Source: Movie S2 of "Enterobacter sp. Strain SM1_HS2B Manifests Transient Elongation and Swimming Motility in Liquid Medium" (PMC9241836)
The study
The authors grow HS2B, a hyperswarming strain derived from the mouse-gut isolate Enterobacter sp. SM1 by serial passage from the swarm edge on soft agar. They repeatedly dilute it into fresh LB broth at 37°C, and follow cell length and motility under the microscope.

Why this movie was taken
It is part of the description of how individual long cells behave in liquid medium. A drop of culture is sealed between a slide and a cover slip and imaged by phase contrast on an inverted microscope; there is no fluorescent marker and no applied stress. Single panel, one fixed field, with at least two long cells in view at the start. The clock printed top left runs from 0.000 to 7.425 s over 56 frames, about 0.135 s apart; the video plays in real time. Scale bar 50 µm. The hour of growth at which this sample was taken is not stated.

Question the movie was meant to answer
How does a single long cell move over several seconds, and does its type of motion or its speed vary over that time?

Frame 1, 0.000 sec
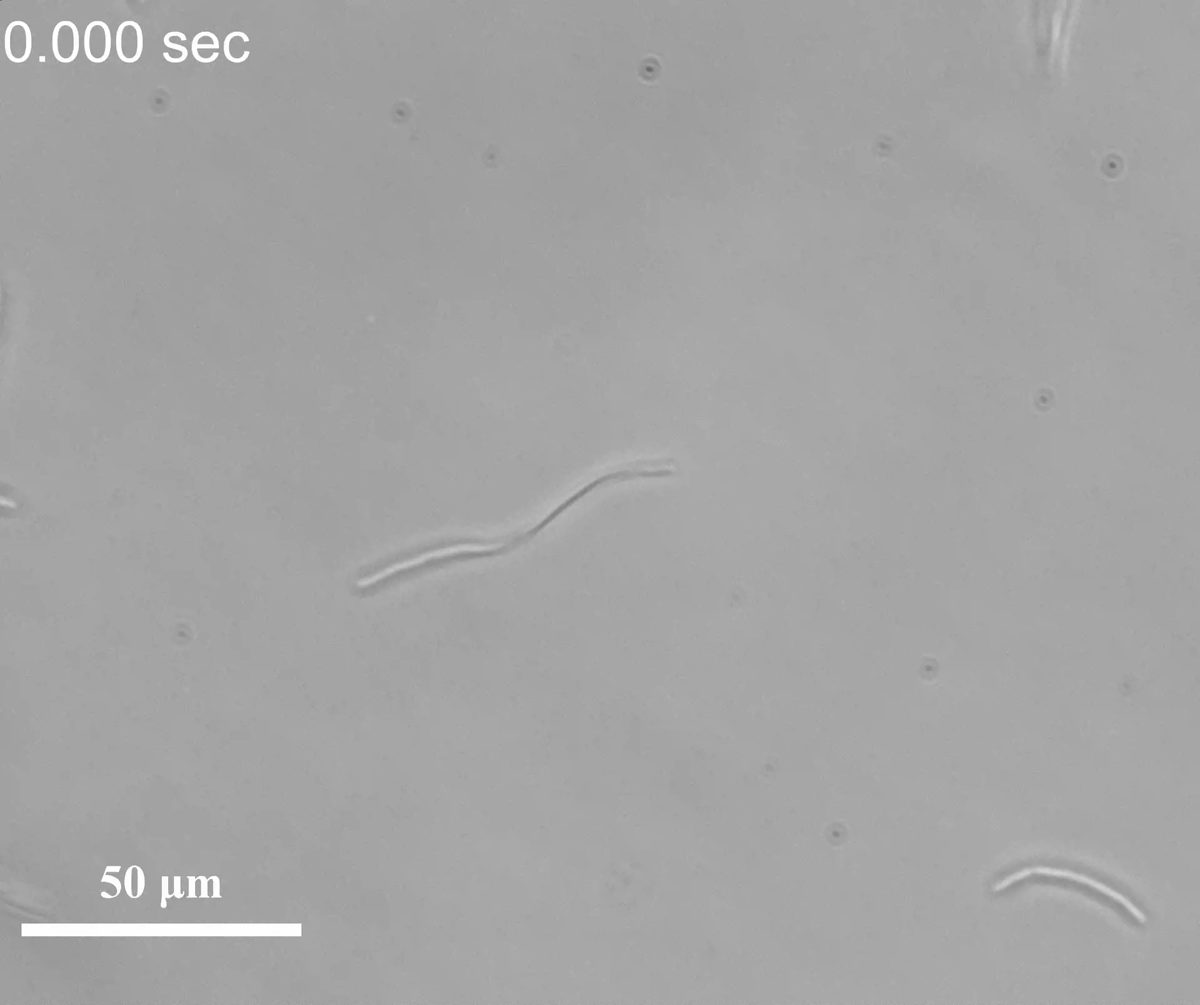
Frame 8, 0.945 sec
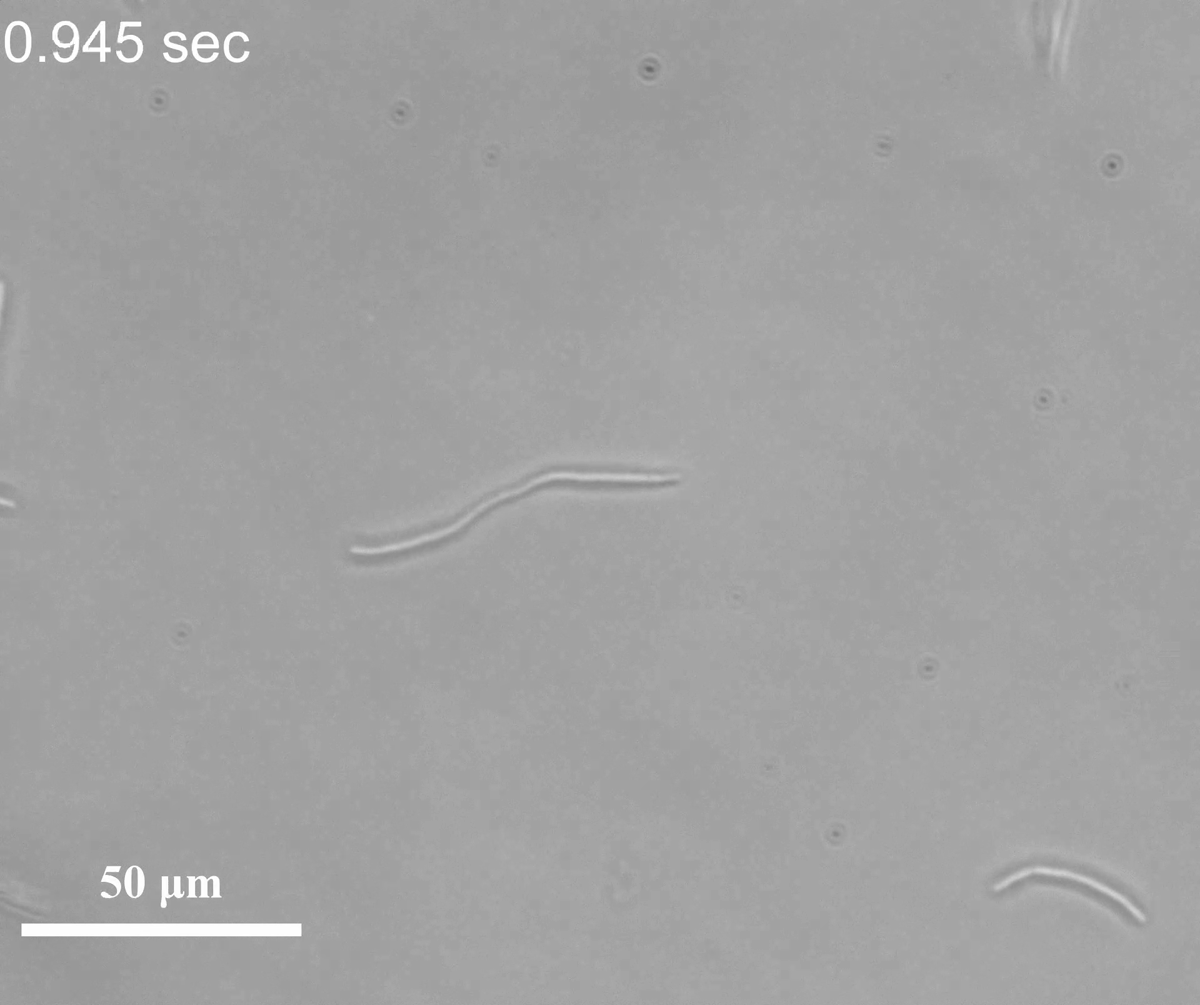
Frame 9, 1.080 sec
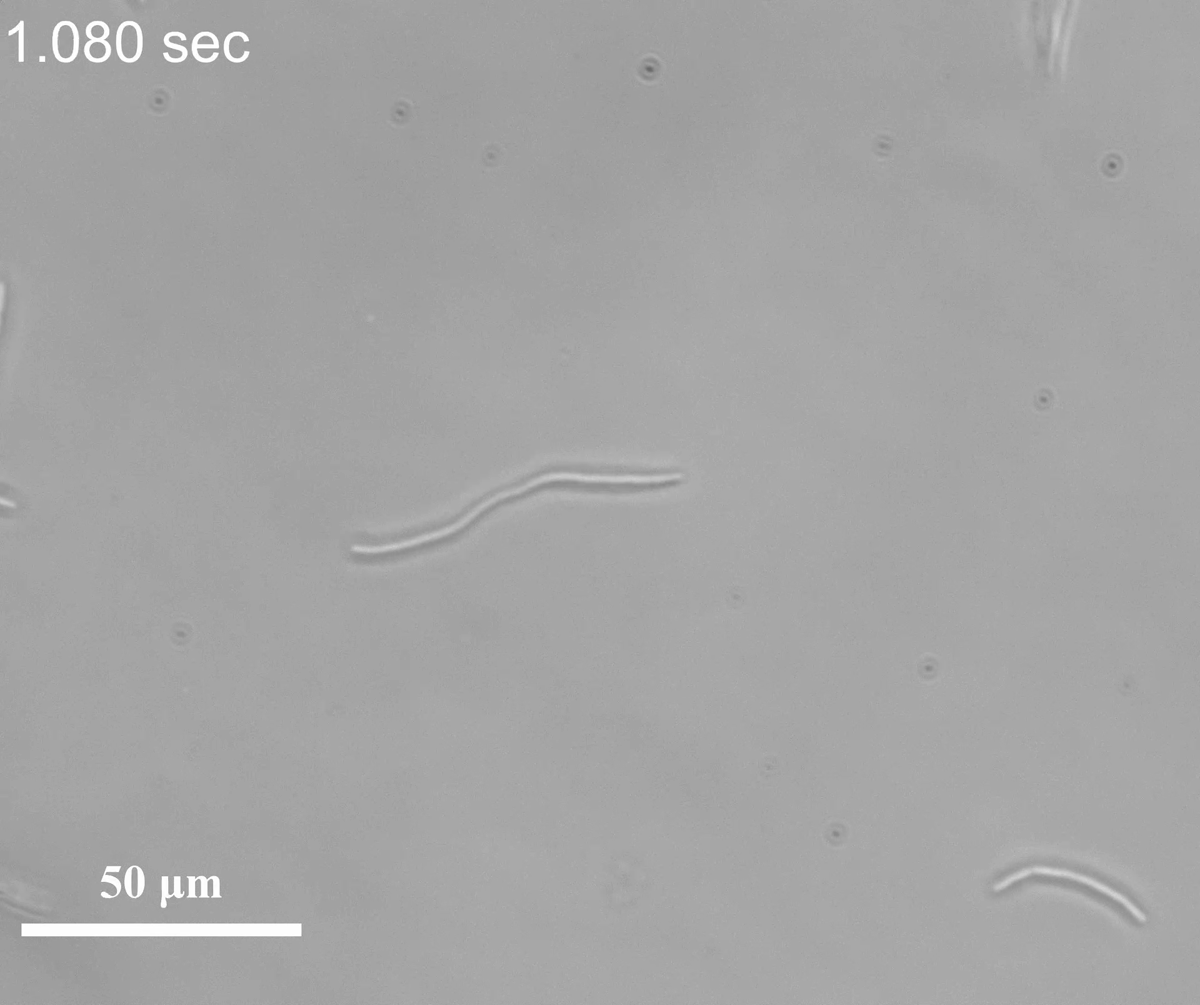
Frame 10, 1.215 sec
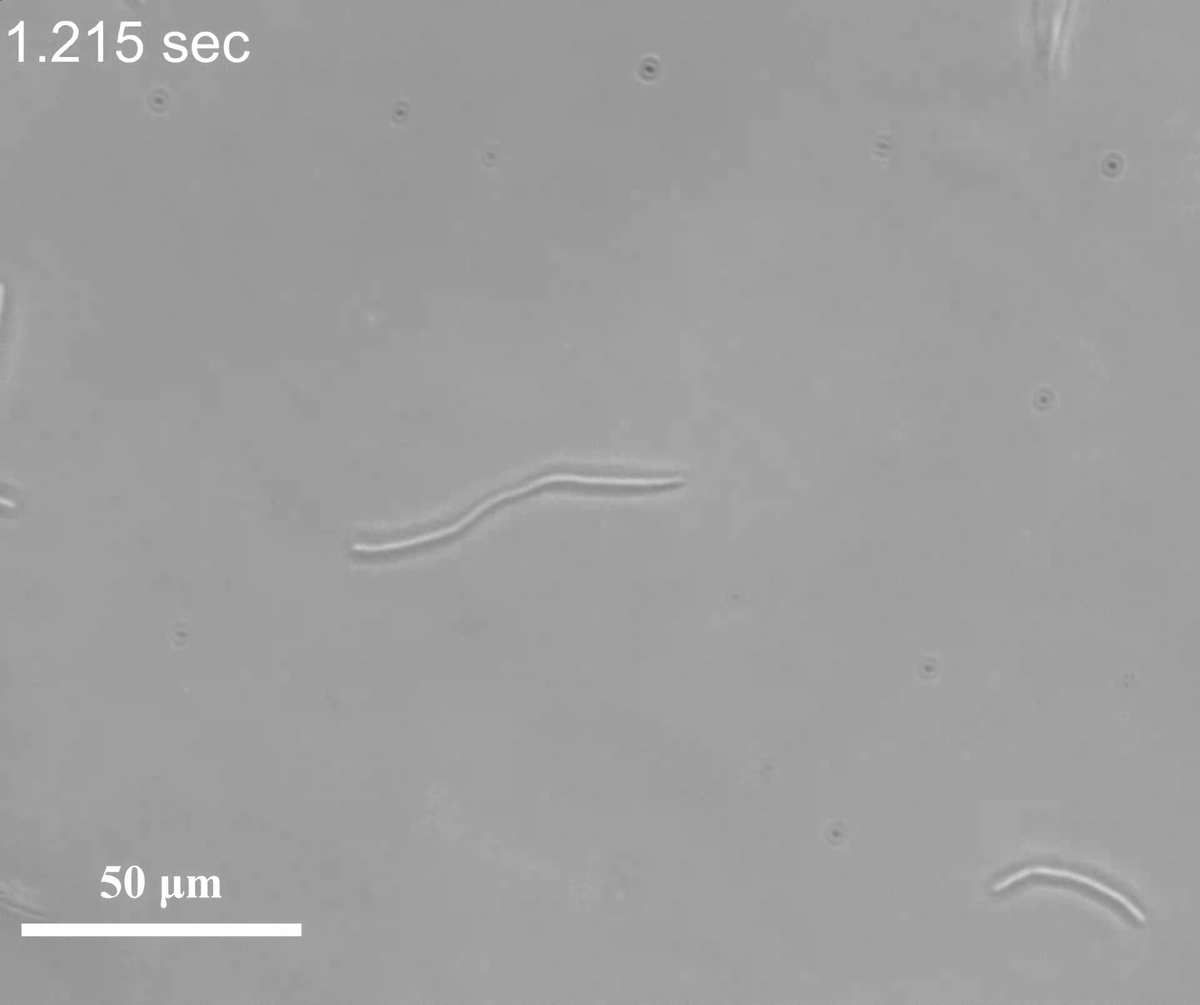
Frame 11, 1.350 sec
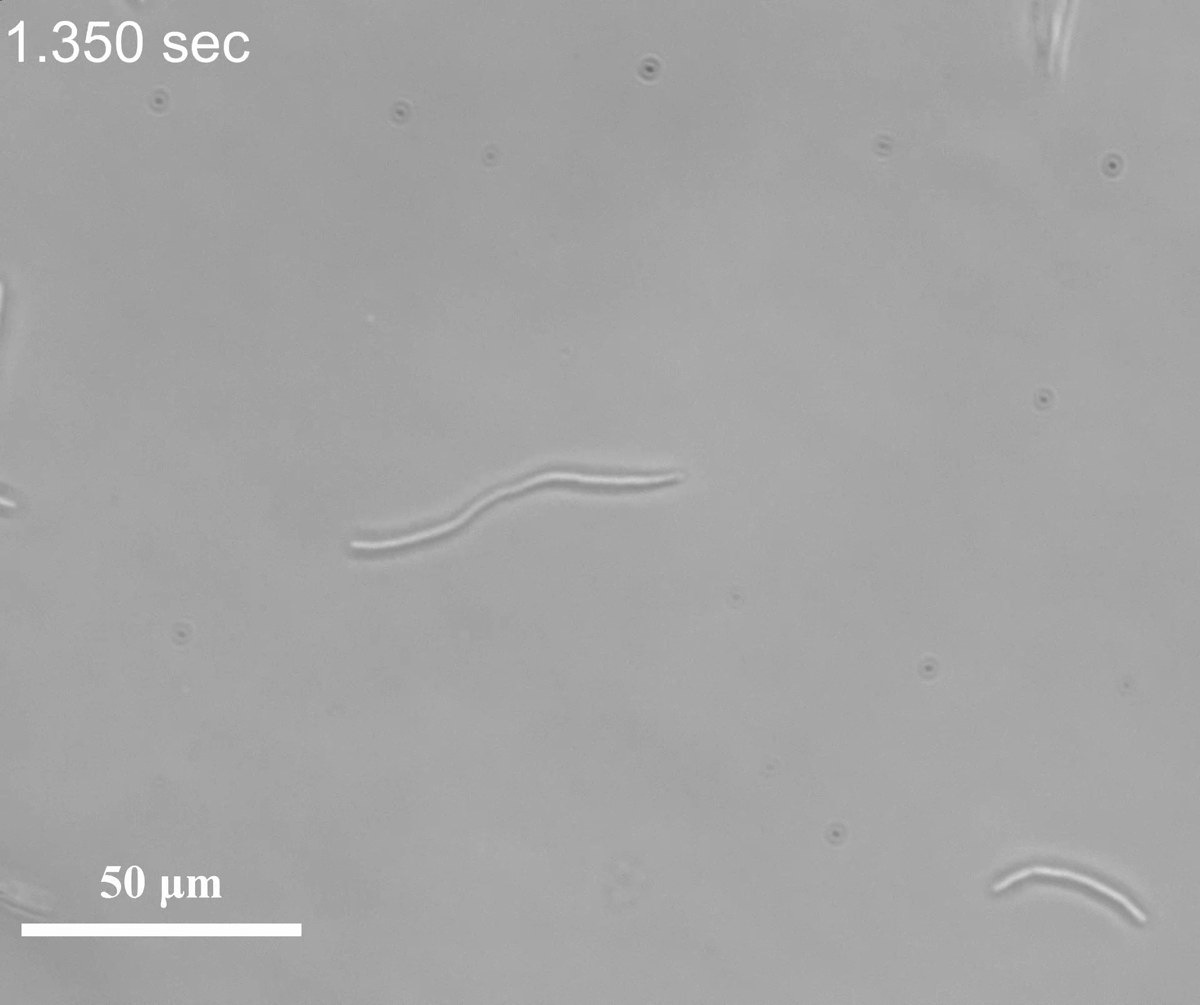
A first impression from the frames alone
Roll is uncoupled from travel, and simple opposing bundles do not explain it. Frames: the filament rolls with almost no net travel (shapes recur after about 0.68 s), stops for about 0.4 s, then rolls while advancing 10-11 µm per turn. The order of shapes is the same before and after the stop: a trailing kink lengthens, the defocused stretch runs forward, and the crest follows. The apparent roll sense is therefore unchanged. At that later ratio, the early roll should have carried the cell about 10 µm. Established mechanics: two counterclockwise left-handed bundles pointing in opposite directions cancel both thrust and body torque. That could explain the stop but not rolling in place, so the summary's idea that opposing bundles share torque while thrust cancels needs revision. Inference: rolling in place needs something else, such as a bundle in a clockwise right-handed form opposing the main one, local holding or drag at the glass, or backward thrust from the chiral body. The cell may have passed through three flagellar or contact states. Glass contact alone remains plausible.

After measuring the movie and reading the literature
Long bacterium rolls in place before swimming away
In one film of one very long bacterium, the cell made about one turn on its long axis with about 1 um or less of forward travel, stopped for about 0.4 s, then swam off turning in apparently the same direction; the paper already describes turning without travelling, and the cause is untested.

Untested first: the cause. Choosing between flagellar alignment, glass and mixed bundles needs labelled flagella, height above the glass and faster frames, and none is in this film. The other three movies show 0 clear cases of rolling in place (0 of 6 long cells in S1, 0 of 1 in S4, S3 inconclusive), though none was filmed to catch a launch.

What is seen, in one cell and one launch. Matching every picture to the shapes of the later swim gives a roll phase. It advances from frame 2 to 8 by about 1.1 turns, in the same order as in the swim, holds over frames 8-11 (0.945-1.35 s), and restarts at frames 12-13. Two early frames, 1 and 6, are weakly placed. At matched phase the cell moved +1.1 and +0.4 um forward in an early turn, against 9.0-12.6 um per 4 frames for well-matched swimming pairs. One less well-matched pair gives 3-4 um backward, so the true error is perhaps 1-4 um, still far from the roughly 10 um that the later ratio predicts. A stuck cell and debris did not move. The reader's description stands, with roll sense apparent only, since sampling is 0.135 s.

Sideways motion. The cell drifts 1.6-1.9 um per turn while rolling in place and little while stopped. That suggested rolling on glass. But it also moves 1.7 um sideways between frames 11 and 12 with almost no roll, and drifts little per turn in the swim. The drift does not prove glass contact.

What it means. Two opposite bundles on one axis do cancel torque as well as thrust; that is established mechanics and a fair objection. It does not require a clockwise bundle, glass or body thrust: flagella pointing sideways or wound round the body could turn it without pushing it forward. I put misaligned flagella at 45%, glass at 33%, mixed bundles at 12%, aliasing or flexing at 7%, and body thrust at 3%.

What is known. The paper's legend, Results and Discussion already report self-rotation without translocation, sudden swimming, and bundle alignment as a possible reason. Fig 3 plots speed only; Fig 5 supports rigid rotation in another cell; Fig 6 shows rotation rate varying several-fold at nearly constant speed. Alignment as a switch to swimming is modelled in PMC6048115, and flagella rolling around stuck cells before escape is described in PMC7326100. I did not find roll sense, the stop or the drift in what I read.

Verdict: real, and in the source paper in its main point, with a few extra measurements from one cell. The authors' 37 frames/s film of the three plotted launches is the cheapest next test.

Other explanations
1. Holding or drag at the glass, about 33%. For: sideways drift of 1.6-1.9 um per turn in the early roll and little in the stop; an immobile cell is in focus in the same field, suggesting nearby glass (inference); yaw changes sign at launch. Against: 1.7 um sideways at f11->12 with almost no roll, and little drift per turn in the swim, so the drift is not simply rolling on a wall; a hold must block forward thrust but permit roll and sideways motion. Release from glass at launch remains possible. 
2. A clockwise or polymorphic bundle opposing the main one, about 12%. For: torques would add while thrusts oppose; a motor change could explain the stop. Against: no flagellar evidence. 
3. Backward thrust from the chiral body alone, about 3%. Against: the same body and roll sense later advance about 10 um per turn. 
4. Aliasing or flexing, about 7%. For: 0.135 s sampling, about 1.1 turns, two weakly phased frames. Against: smooth slowing and restart of phase; early shapes match later swim shapes up to NCC 0.82; Fig 5 shows rigid rotation, but of another cell. The camera ran at 37 frames/s; raw frames would decide.

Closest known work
Nearest: PMC9241836 (opened), the source itself: same cell, same rotation-then-swim. Left as new: apparent roll sense unchanged, a 0.4 s stop, travel per turn, sideways drift, all in 1 cell. 
PMC6048115 (opened, passages): peritrichous model; flagella normal to the body give negligible swimming, flagella swept behind give swimming. Same alignment idea; short cells; roll without travel not seen in passages read. 
PMC7326100 (opened, passages): E. coli stuck at a surface, flagella roll round the body without motor switching, then escape. The body is pinned rather than rolling on its axis. 
PMC7332011 (opened, passages): Campylobacter makes opposed flagella cooperate by wrapping one; different flagellation. 
PMC5435708 (opened, passages): antibiotic-elongated E. coli; no roll-in-place in passages read. 
PMC6356978, PMC5711944, PMC9021275: search abstracts only, not opened.

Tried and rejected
Midline tracing failed in defocused stretches; replaced by image registration. First registration rotated about the crop centre and biased displacement; redone about the cell centre, then with a turn-averaged axis, three blurs and two window heights; those variants agreed closely but share the same images, so they do not measure the full error. My first reading, that sideways drift is tied to roll, was rejected as a simple rule: f11->12 drifts with almost no roll. Stage drift rejected. Absolute roll sense and handedness: not obtainable. S3 roll period: failed, lag correlations 0.33-0.41. A zero-speed S1 'track' was excluded as probably the scale bar. S1 and S4 shape frequencies may be twice the true rotation.

